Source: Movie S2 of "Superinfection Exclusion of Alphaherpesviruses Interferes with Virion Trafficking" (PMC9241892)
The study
The authors ask how a first infection with an alphaherpesvirus (pseudorabies virus, PRV, or herpes simplex virus 1) affects a second virus reaching the same cell, using fluorescent viruses and live microscopy.

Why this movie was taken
It is one of a pair of live recordings of pig kidney PK15 cells given the dual-labelled virus PRV 137. From the file order, this should be the superinfection condition: cells first infected with a nonfluorescent PRV, then given PRV 137 2 h later; the other movie shows PRV 137 on uninfected cells. The file has no caption saying which is which. Green is GFP fused to the envelope protein gM; red is mRFP fused to the capsid protein VP26; overlapping green and red marks an intact virion. Fluorescence is merged with brightfield in a single panel. Imaging began right after PRV 137 was applied. Frames are 2.5 min apart; the printed clock runs from 0.085 to 1.086 h. Scale bar 10 µm.

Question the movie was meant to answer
Where are the green and red signals in relation to the cell, and do their positions or overlap change over time?

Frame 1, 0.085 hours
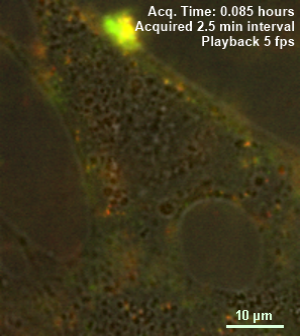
PRV enters a cell in steps that its two labels can separate. Known from other work: glycoproteins gC and gD attach the virion to heparan sulfate and to receptors such as nectin-1 (PMC5453625), then gB and gH/gL fuse the envelope with a cell membrane, at the surface or, in many PK15 infections, after clathrin-mediated uptake (PMC10876092). Fusion should leave gM-GFP in that membrane and release the VP26-mRFP capsid, which dynein carries along microtubules to nuclear pores. The experiment probes whether an earlier infection interrupts this route. This is presumably the superinfected cell, but the unlabelled first virus cannot be seen, so the frame alone cannot confirm it.

About 5 min into the recording, virus already appears to be associated with the PK15 cell. A mass about 5 µm across carrying both gM and VP26 sits at its margin, probably a clump of many virions, and smaller dual-labelled puncta line the same border, as expected for intact particles at the surface. The cell is packed with vesicles, which probably overlie the nucleus. The smooth oval of about 13 by 16 µm is as featureless as the cell-free medium, so it is probably a gap between cells, and the few puncta near its rim are at a cell edge. Some spots among the vesicles look mainly VP26-positive. They could be released capsids, but faint gM or vesicle autofluorescence could look similar, and virions on the cell's upper or lower surface would appear to lie inside. Entry is therefore not yet established.

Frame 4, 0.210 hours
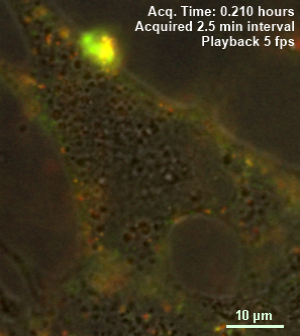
The PK15 cell is still holding PRV 137 at its surface, with no clear sign of mass entry over these 7.5 min. The large clump travels about 5 µm with the shifting cell edge, and a few small VP26-containing puncta stay on the opposite margin, which suggests firm attachment. The gap between the cells shifts only about 3 µm and narrows from about 13 by 16 to 12 by 14 µm, so the cell margins are moving as well as any stage drift, and the clump's movement needs no viral transport.

One lobe of the clump stays gM-rich while the other carries more VP26, so it is probably a mix of virions with capsid-free particles or membrane debris. The gM-rich patches along the margin have the same ambiguity: they could also be gM left behind by fusion.

Vesicles have regrouped beside the gap, consistent with active trafficking. VP26-containing spots lie along the gap's rim, including one where none was evident earlier. This rim is a cell edge, so surface-bound virus is the simplest reading. The nucleus probably lies under the central vesicles, and no row of VP26 puncta marks it.

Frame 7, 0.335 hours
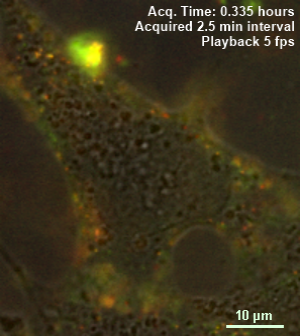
PRV 137 remains concentrated at the PK15 cell's borders, while fresh virus is still available from the medium. Particles appear and vanish in the cell-free space between frames, so they are probably drifting inoculum. Dual-labelled puncta look more numerous along both margins by about 20 min, which would fit continued binding, although focus and cell movement could also bring them into view.

The free particle now beside the clump shows VP26 and gM side by side. If the channels were captured in sequence, an intact moving virion would split this way, so a single-label or offset spot need not be a released capsid. That weakens a capsid reading for mobile spots.

The clump keeps its gM-rich and dual-labelled lobes, and the gM-rich stretch on the opposite margin persists. The vesicle-filled centre, which probably overlies the nucleus, gains no VP26-dominant puncta. The cell itself stays active: a blurred protrusion, probably an actin-driven ruffle lifted above the focal plane, spreads from the concave margin, the gap between the cells narrows further to about 11 by 13 µm, and the large vesicles beside that gap thin out.

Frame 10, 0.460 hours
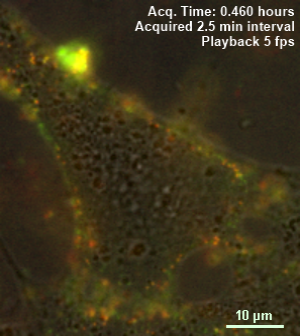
PRV 137 is holding to the outlines of the PK15 cells rather than filling their interiors. By the end of these 7.5 min, mostly dual-labelled puncta form a beaded row along the far part of the concave margin, consistent with intact virions held at the surface. New binding, lateral movement or a sharper focal plane could each produce this alignment.

The gap between the cells narrows to about 10 µm, and a smaller opening appears nearby. VP26-leaning puncta cluster along the rim of the narrowing gap. Border virus gathered together as the edges advance would explain this, though released capsids cannot be excluded because faint gM could be missed. The central cytoplasm gains no comparable cluster.

The cell is remodelling its edge: the concave margin straightens, while the presumed ruffle remains raised as a blurred, finger-like protrusion. The clump stays attached with both lobes, while the opposite gM-rich stretch persists, still ambiguous between capsid-free particles and fusion-deposited gM.

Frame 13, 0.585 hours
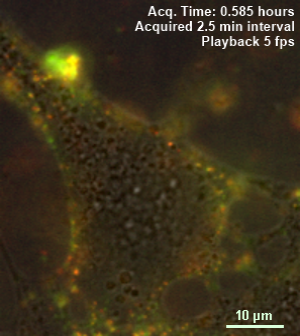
The PK15 cell and its neighbour are rearranging their contact while PRV 137 stays mainly along the cell borders. The small opening between them enlarges from about 5 to 9 µm over these 7.5 min and further smooth ovals appear, leaving thin strands between them. The cells are probably pulling apart with adhesive bridges remaining, although large vacuoles in a thin cell edge could look similar. Dual-labelled puncta now trace the border beside these openings, and the earlier beaded row spreads out. Attached virus redistributing with the remodelled surface would explain this without entry.

The VP26-leaning cluster beside the older, still narrowing gap blurs into a patch about as close to the cell edge as before. It could be border virus leaving focus or a few released capsids, but it does not spread toward the cell centre.

The gM-rich stretch on the opposite margin resolves into discrete puncta. gM delivered by fusion would be expected to spread through the membrane, so this favours bound capsid-light particles or debris, though local gM patches remain possible. The clump moves with the cell and keeps both lobes, with a faint gM haze on the margin beside it. The vesicle-rich centre gains no obvious VP26 cluster, so mass capsid release is still not evident.

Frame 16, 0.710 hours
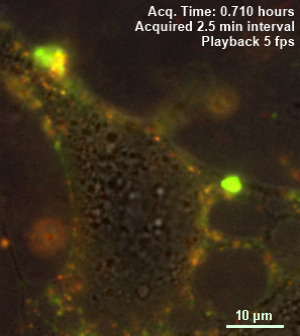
The PK15 cell keeps pulling in its margin while new inoculum reaches the contact with its neighbour. Its body narrows from about 26 to 23 µm, and the openings between the cells rearrange: the older gap fades from view as the adjacent one expands to about 13 µm. A thin strand studded with dual-labelled puncta now separates the two largest openings. Virus on a retracting surface would probably be gathered onto such adhesive bridges, so the stronger outline need not mean new binding.

A very bright gM-rich body about 3 µm across appears in the cell-free space beside this contact at 0.627 h, reaches the edge within one interval and then stays against it as the cells shift, suggesting adhesion. It is many times wider than a virion (about 0.2 µm), so it is probably aggregated particles or gM-bearing debris. Its gM signal is saturated while its VP26-channel signal is not, so the gM excess is real and some VP26 may be present too. The gM-rich stretch on the opposite margin dims, leaving one clear spot, but a focus change or detachment could explain that as well as uptake. The central cytoplasm still gains no VP26 cluster.

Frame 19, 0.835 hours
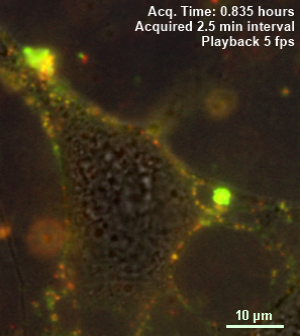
The PK15 cell and its neighbour are still remodelling their contact, and PRV 137 travels with the moving surface instead of leaving it. The largest opening widens from about 13 to 18 µm while the one above it narrows and is nearly lost. A new gap of about 3 µm opens beside the gM-rich body. This is probably retraction and merging of adhesive bridges, with cell tension pulling the larger opening wider.

Mostly dual-labelled puncta line the new gap and the borders of the large one, now as separate beads. Part of that sharpness is focus, but it shows particles keeping gM and VP26 together about 50 min in, as expected for unfused virions. Endosomal virions would also keep both labels, though their outlining of cell edges favours the surface.

The gM-rich body stays attached through this rearrangement, as does the two-lobed clump. The vesicle-rich centre still gains no clear VP26 cluster, so large-scale capsid delivery remains unsupported, although single dim capsids could be missed.

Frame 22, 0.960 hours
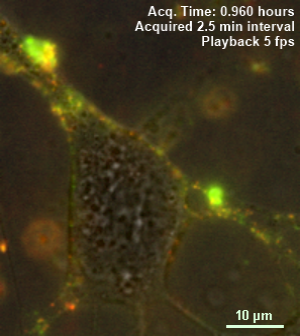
The PK15 cell is pulling in on several sides, and the attached PRV 137 is carried onto its stretched ends. The cell body narrows from about 22 to 19 µm across the middle, and its free sides develop smooth dark edges, as expected when a margin thickens and rounds up. At the end away from the clump, the granular cytoplasm draws up and leaves fine strands, probably retraction fibres. The gap beside the gM-rich body widens to about 5 µm by 0.919 h, then narrows to about 4 µm by 0.960 h, its thin bridges still studded with puncta. Actomyosin contraction with loosening adhesions would explain this. PRV's US3 kinase breaks down actin stress fibres in other studies (PMC7694389), but ordinary motility or light stress could also reshape the cell.

Dual-labelled puncta crowd the neck toward the clump, probably gathered as it narrows. The gM haze among them becomes distinct from the clump as the neck draws out. It could be membrane gM from limited fusion, or out-of-focus particles.

The gM-rich body now shows a dual-labelled end, suggesting that it includes virions or has others stuck to it. The central cytoplasm still shows no VP26 cluster after nearly an hour.

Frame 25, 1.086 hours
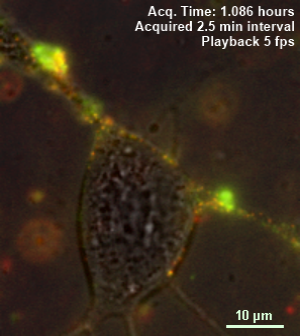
The PK15 cell is contracting into a spindle, and the virus-bearing surface is bunching up where its extensions taper. The body stays about 19 µm wide with rounded, dark edges, but the neck toward the clump thins, drawing the clump about 2 µm back, and the puncta-studded extension at the opposite end shrinks to fine strands. The gap beside the gM-rich body closes as its bridges come together, probably as slackening bridges merge.

Dual-labelled puncta still bead the margins. The gM haze persists and compacts into a knob about 4 µm across. It moves with the neck, so it is probably cell-associated: folded membrane carrying gM, or trapped capsid-light particles. Limited fusion remains possible. A VP26-rich spot appears at the margin only in the last frame, too briefly to call a capsid.

The interior gains no VP26 cluster. In the companion movie, a cell given the same virus shows single VP26 puncta without gM on its nuclear envelope from about 0.30 h, and a row of them by about 1.09 h. Their absence here fits a block before capsid delivery, although the vesicles hide this cell's nuclear outline and single dim capsids could be missed.

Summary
PRV enters by binding receptors and fusing its envelope with a cell membrane, at the surface or after uptake. Fusion should leave gM behind and free the VP26-bearing capsid to travel along microtubules to the nucleus. In this PK15 cell, presumably already infected, virus was attached from the first frame (0.085 h): a two-lobed clump plus puncta along the margins. Some VP26-leaning spots lay among the vesicles early on, but their depth was unclear. From 0.335 to 0.585 h, dual-labelled puncta became more obvious along the borders, through binding, redistribution or better focus. A VP26-leaning patch formed beside a closing gap between the cells from about 0.42 h, but stayed at the cell edge. A gM-rich body appeared at 0.627 h, joined the contact with the neighbouring cell and stayed.

Meanwhile the cell changed shape. The first gap narrowed from about 13 to 10 µm by 0.460 h and was then lost, while other gaps opened and merged. By 1.086 h the cell had contracted into a compact spindle about 19 µm wide, held by thin strands. Surface virus moved with the membrane and gathered on tapered extensions. The interior never gained a VP26 cluster.

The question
Both signals stay mainly at the cell's outline, and most puncta there keep gM and VP26 together, as expected for intact virions held at the surface. Frames at 0.585, 0.835 and 1.086 h show this best; 0.085 h is less clear because spots overlie the cytoplasm. The main change is sharper outlining and crowding onto extensions, with no visible inward shift of VP26. In the companion movie, by contrast, VP26 puncta without gM sit on the nuclear envelope from about 0.30 h and form a row there by about 1.09 h, while gM gathers in patches near the cell edge. This contrast supports the inferred conditions and a block before capsid delivery. It rests on one cell each: vesicles hide the nuclear outline here, contraction could shift focus, and single dim capsids could be missed. The movie does not show the mechanism. In HSV-1-infected keratinocytes, newly made gD begins to reorganize nectin-1 at about 2 h and its removal blocks superinfection (PMC10950026); a similar receptor loss would be a candidate here, with virus still held by other attachments.

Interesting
1. *Cell retraction.* The cell loses spread area and contacts within an hour (0.460 to 1.086 h), while the companion cell spreads into the neighbouring space under the same frame interval. The first virus may be responsible, perhaps through US3. Light stress alone looks less likely, but exposure may have differed. The retraction is certain, its cause is not. Image mock-infected, US3-null-preinfected and low-light cells with an actin reporter.

2. *gM-rich bodies.* One lobe of the clump and the body near the neighbour carry more gM relative to VP26 than the clump's other lobe. They could be capsid-free light particles, which PRV is known to make (PMC4959669), or membrane debris that binds like virions. I am fairly sure of the relative gM excess, since gM saturates in the body and VP26 does not, but some VP26 is probably present too. Test with unsaturated imaging, correlative electron microscopy and gradient-purified inoculum.

3. *Virus on bridges.* Puncta collect on strands between cells (0.835 and 1.086 h). Retraction may simply concentrate bound virus, or strands may carry it toward neighbours. The enrichment is fairly clear, transport is a guess. Track particles at second-scale intervals with a membrane dye, with and without myosin inhibition.

